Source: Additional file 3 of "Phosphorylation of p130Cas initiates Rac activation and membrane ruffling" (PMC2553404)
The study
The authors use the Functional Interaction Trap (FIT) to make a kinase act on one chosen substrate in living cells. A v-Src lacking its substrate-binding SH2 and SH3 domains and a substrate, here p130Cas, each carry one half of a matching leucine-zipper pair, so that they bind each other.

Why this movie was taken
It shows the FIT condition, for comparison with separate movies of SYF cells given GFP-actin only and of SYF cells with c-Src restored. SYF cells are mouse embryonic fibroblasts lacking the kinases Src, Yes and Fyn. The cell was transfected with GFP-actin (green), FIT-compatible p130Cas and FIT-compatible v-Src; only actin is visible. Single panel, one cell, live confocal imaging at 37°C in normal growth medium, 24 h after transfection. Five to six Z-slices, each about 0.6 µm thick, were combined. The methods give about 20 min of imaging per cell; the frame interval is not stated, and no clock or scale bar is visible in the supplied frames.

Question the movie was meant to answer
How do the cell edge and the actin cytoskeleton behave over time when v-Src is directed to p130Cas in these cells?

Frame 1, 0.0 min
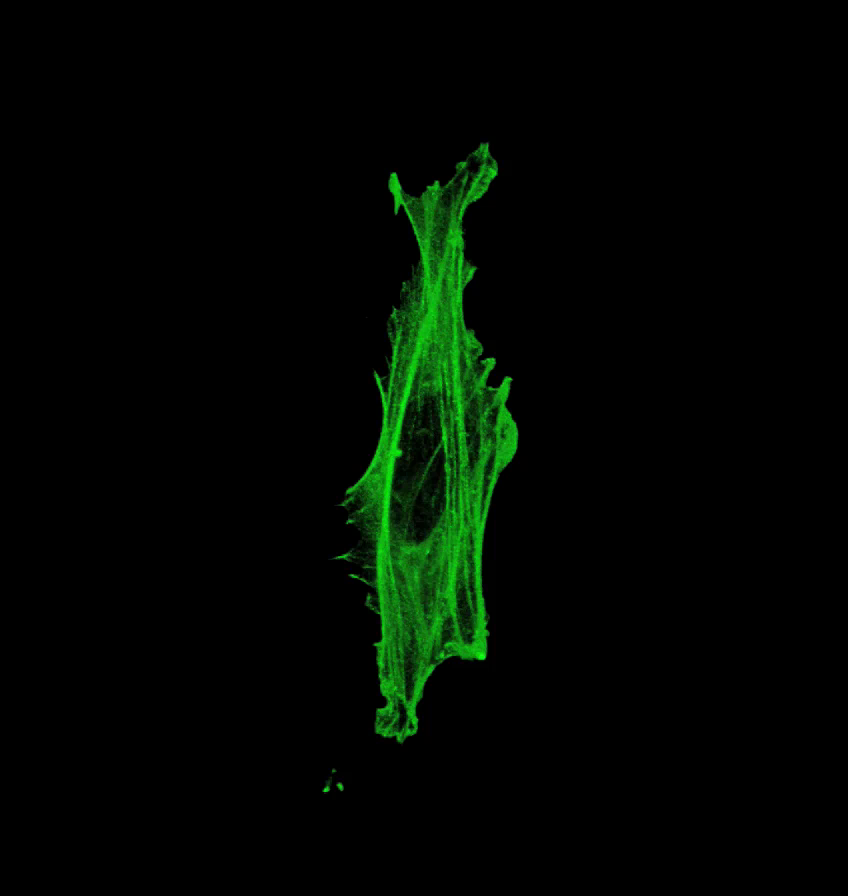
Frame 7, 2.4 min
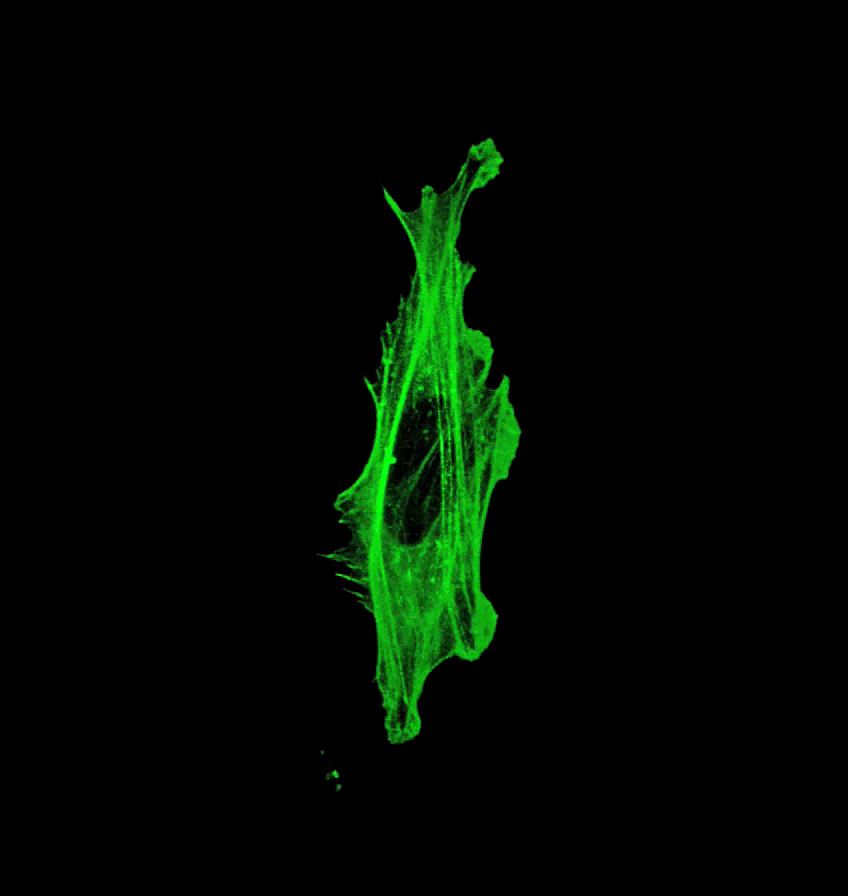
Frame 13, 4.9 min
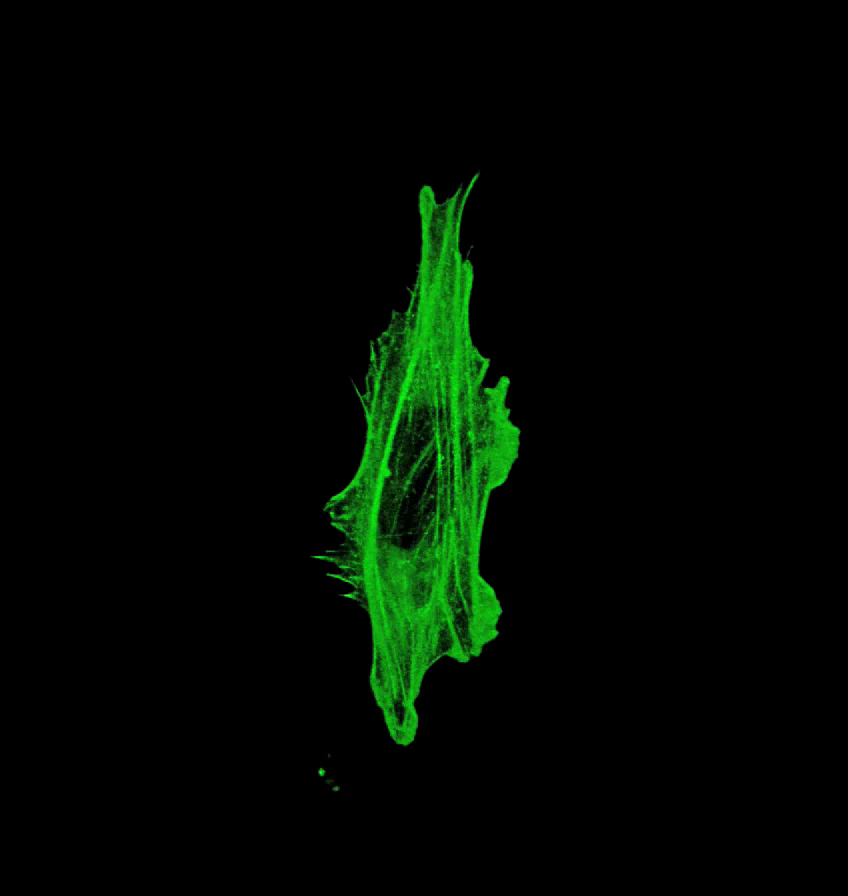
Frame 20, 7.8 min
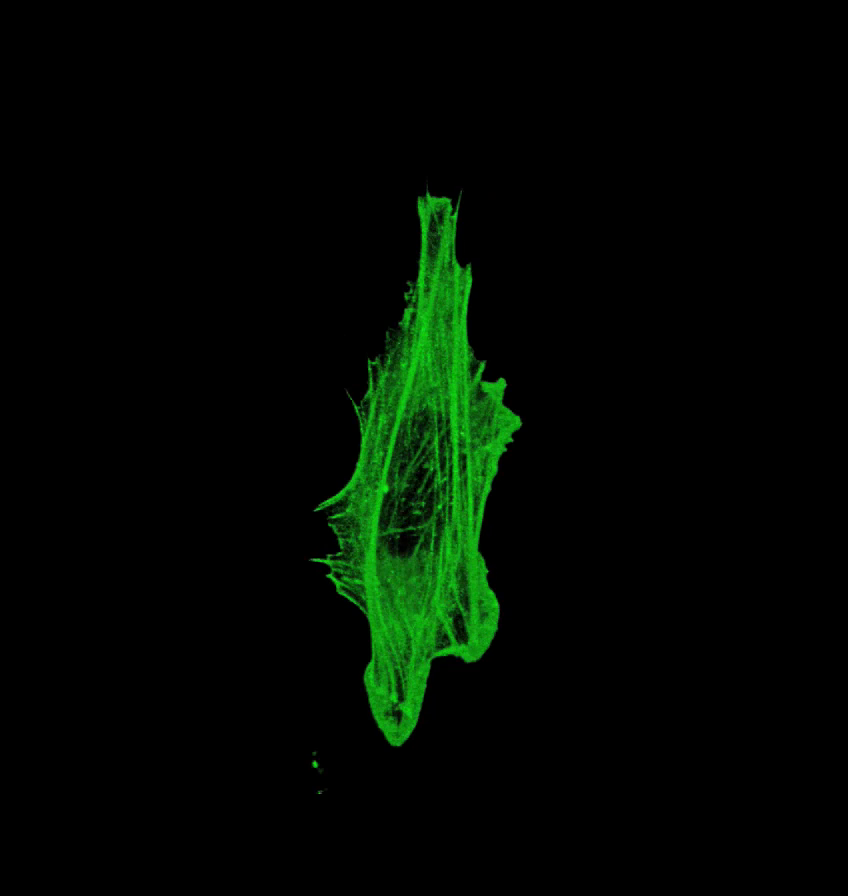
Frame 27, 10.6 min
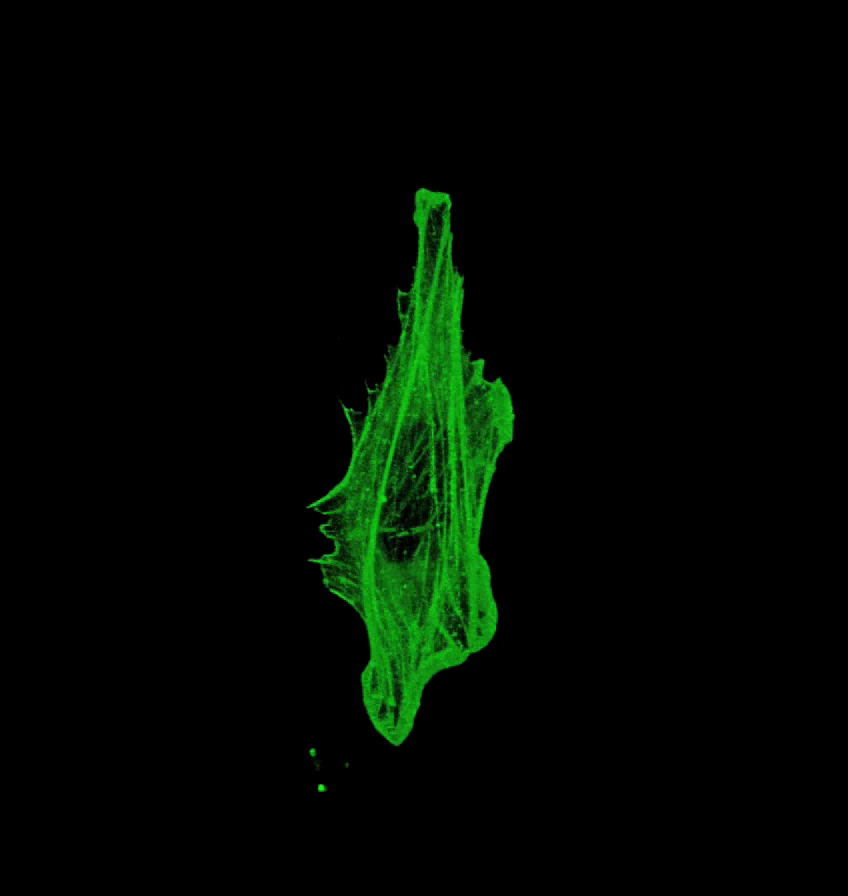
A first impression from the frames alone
Knob slides along the cell axis before the upper end visibly collapses, then parks. Seen: the knob is already moving toward the lower end in the first 2.4 min, while the upper club is still a broad sheet. It speeds up somewhat during the collapse, continues until about 10 min, then stays nearly at the same level to the end. The nuclear region and the lower tip move much less, so this is not whole-cell translation along the axis. This revises my summary, which tied the sliding to upper-end release. Inference: contraction or treadmilling of this fiber may come first and help pull the upper anchors off. Alternatively the knob is a cargo, or a node moving on the fiber. It stays one discrete structure throughout, which suggests a stable node.

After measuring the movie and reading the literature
Sliding actin knob joins a wider inward drift
In the one cell filmed, a bright actin knob slides about 47 pixels and then stops; fainter actin above it mostly drifts the same way while actin where it stops was already nearly still, so it is probably a marker carried by ordinary inward actin flow rather than a sign of one fibre pulling the cell end loose.

First, what could not be tested. Whether this fibre contracts or grows, and whether it pulls the anchors off, needs myosin or adhesion labels, bleached marks or cutting. The movie has only actin, merged z-slices, no scale and one cell.

The knob is real: 1 knob in 1 cell, followed through all 50 frames. It moves from y 452 to 499 by frame 27, then creeps to 504, at 1.3, 2.3, 1.8 and finally 0.35 px/frame. It moves before the right upper club retracts at frames 8–9. But the left upper corner is already retracting at frame 1, so "before the upper end collapses" is true of one anchor only. The nuclear shadow also shifts, by 36 px at its top edge.

The knob is not alone. With it blanked, 14 of 25 usable windows above it move within 40% of its speed in frames 1–27, against 5 of 26 below. A kymograph that follows the fibre shows streaks parallel to the knob above it. At the place where the knob parks, texture was slow before it arrived, while higher up flow continues to the end. The best reading is a marker carried by regional inward flow into a slow zone beside the nucleus.

Several measurements go against this. Before the collapse only 3 of 8 windows above match. Below the knob, fewer than half the windows (12 of 26) are truly still. Near y 470 the knob passes texture that hardly moves, and in frames 27–38 texture there runs backwards while the knob does not. After frame 27 flow above also slows, so parking is partly a change in time. I therefore put the carried-marker reading at 0.65; independent cargo stays possible.

Among the other movies, no knob was seen in sample frames of 4. Inward flow passes a shuffled-time check in the SYF control, is absent in the Cas-null cell, and cannot be read in the c-Src and wild-type cells, where shuffled frames give as much apparent flow. Flow in SYF without the construct argues against a FIT-specific effect, with one cell per condition.

The source paper describes ruffling, lamellipodia and actin reorganization, and no knob or flow in the passages and figures 2–5 examined. The nearest known result is inward movement of marked actin on stress fibres beside an immobile set near the nucleus. What is left is one ordinary example with a natural marker.

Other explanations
1. Contraction of this one fibre comes first and helps pull the anchors off. For: the knob moves about 9 px before the right club retracts and speeds up as anchors give way. Against: the left corner retracts from frame 1; motion is shared by texture off the fibre. The speed-up equally fits loss of resistance. Needs myosin or adhesion labels, blebbistatin or laser cutting: cannot be run. About 0.2.
2. Growth of the fibre from its upper adhesion. For: texture moves while the club is still in place. Against: motion continues after the club is lost, although new tips exist. Needs photobleached marks: cannot be run. About 0.3 as driver of the flow; compatible with the carried-marker reading.
3. Independent cargo on the fibre. For: it passes still texture near y 470-500 and does not follow the later reversal. Against: steady one-way motion, mostly at the speed of texture above. About 0.2.
4. Stage drift or whole-cell translation. Excluded by slow texture below the nucleus and the steady lower tip.
5. False motion from a sideways-moving oblique fibre. The knob is a discrete spot and streaks survive lateral correction. About 0.03.

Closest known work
Nearest: PMC7877910 (opened by passages). Photoactivated actin on dorsal stress fibres moves centripetally at about 0.3 µm/min, cortical stress fibres near the nucleus are nearly immobile, and arcs flow to the cell centre. Same: marks on fibres carried inward beside a still population. Differs: U2OS, artificial marks, no end release.
PMC11347286 (opened by passages; review): myosin II drives flow along stress fibres, restrained by alpha-actinin. Differs: other cells, no rear release.
PMC4890666 (opened by passages): Cas and actin speckles move inward together at adhesions in Cas-null MEFs. Differs: leading edge, no forced kinase pairing.
PMC5863766 (opened by passages): myosin II accumulates seconds before rear retraction in Dictyostelium. Differs: organism, no stress fibres.
PMC2956669 and PMC4714978 (abstracts only): Cas raises leading-edge actin flux; arcs fuse during centripetal flow.
Left as new: only one more example, with a natural marker, in a FIT cell.

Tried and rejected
The first fibre trace jumped to the cell's left edge above y about 420 and was replaced. Unfiltered window tracking was dominated by sideways fibre motion. Spot linking gave too few tracks for a map. The first filtered map included the knob; it was repeated with the knob masked, where some windows hit the search limit, and again with a wider search that had none. The claim of flow across the whole cell was dropped: matching is regional and partial. The claim that the wild-type cell shows the flow was dropped after its shuffled control failed. Intensity was not used because brightness changes in frames 2-7. No conversion to micrometres: the movie has no scale.

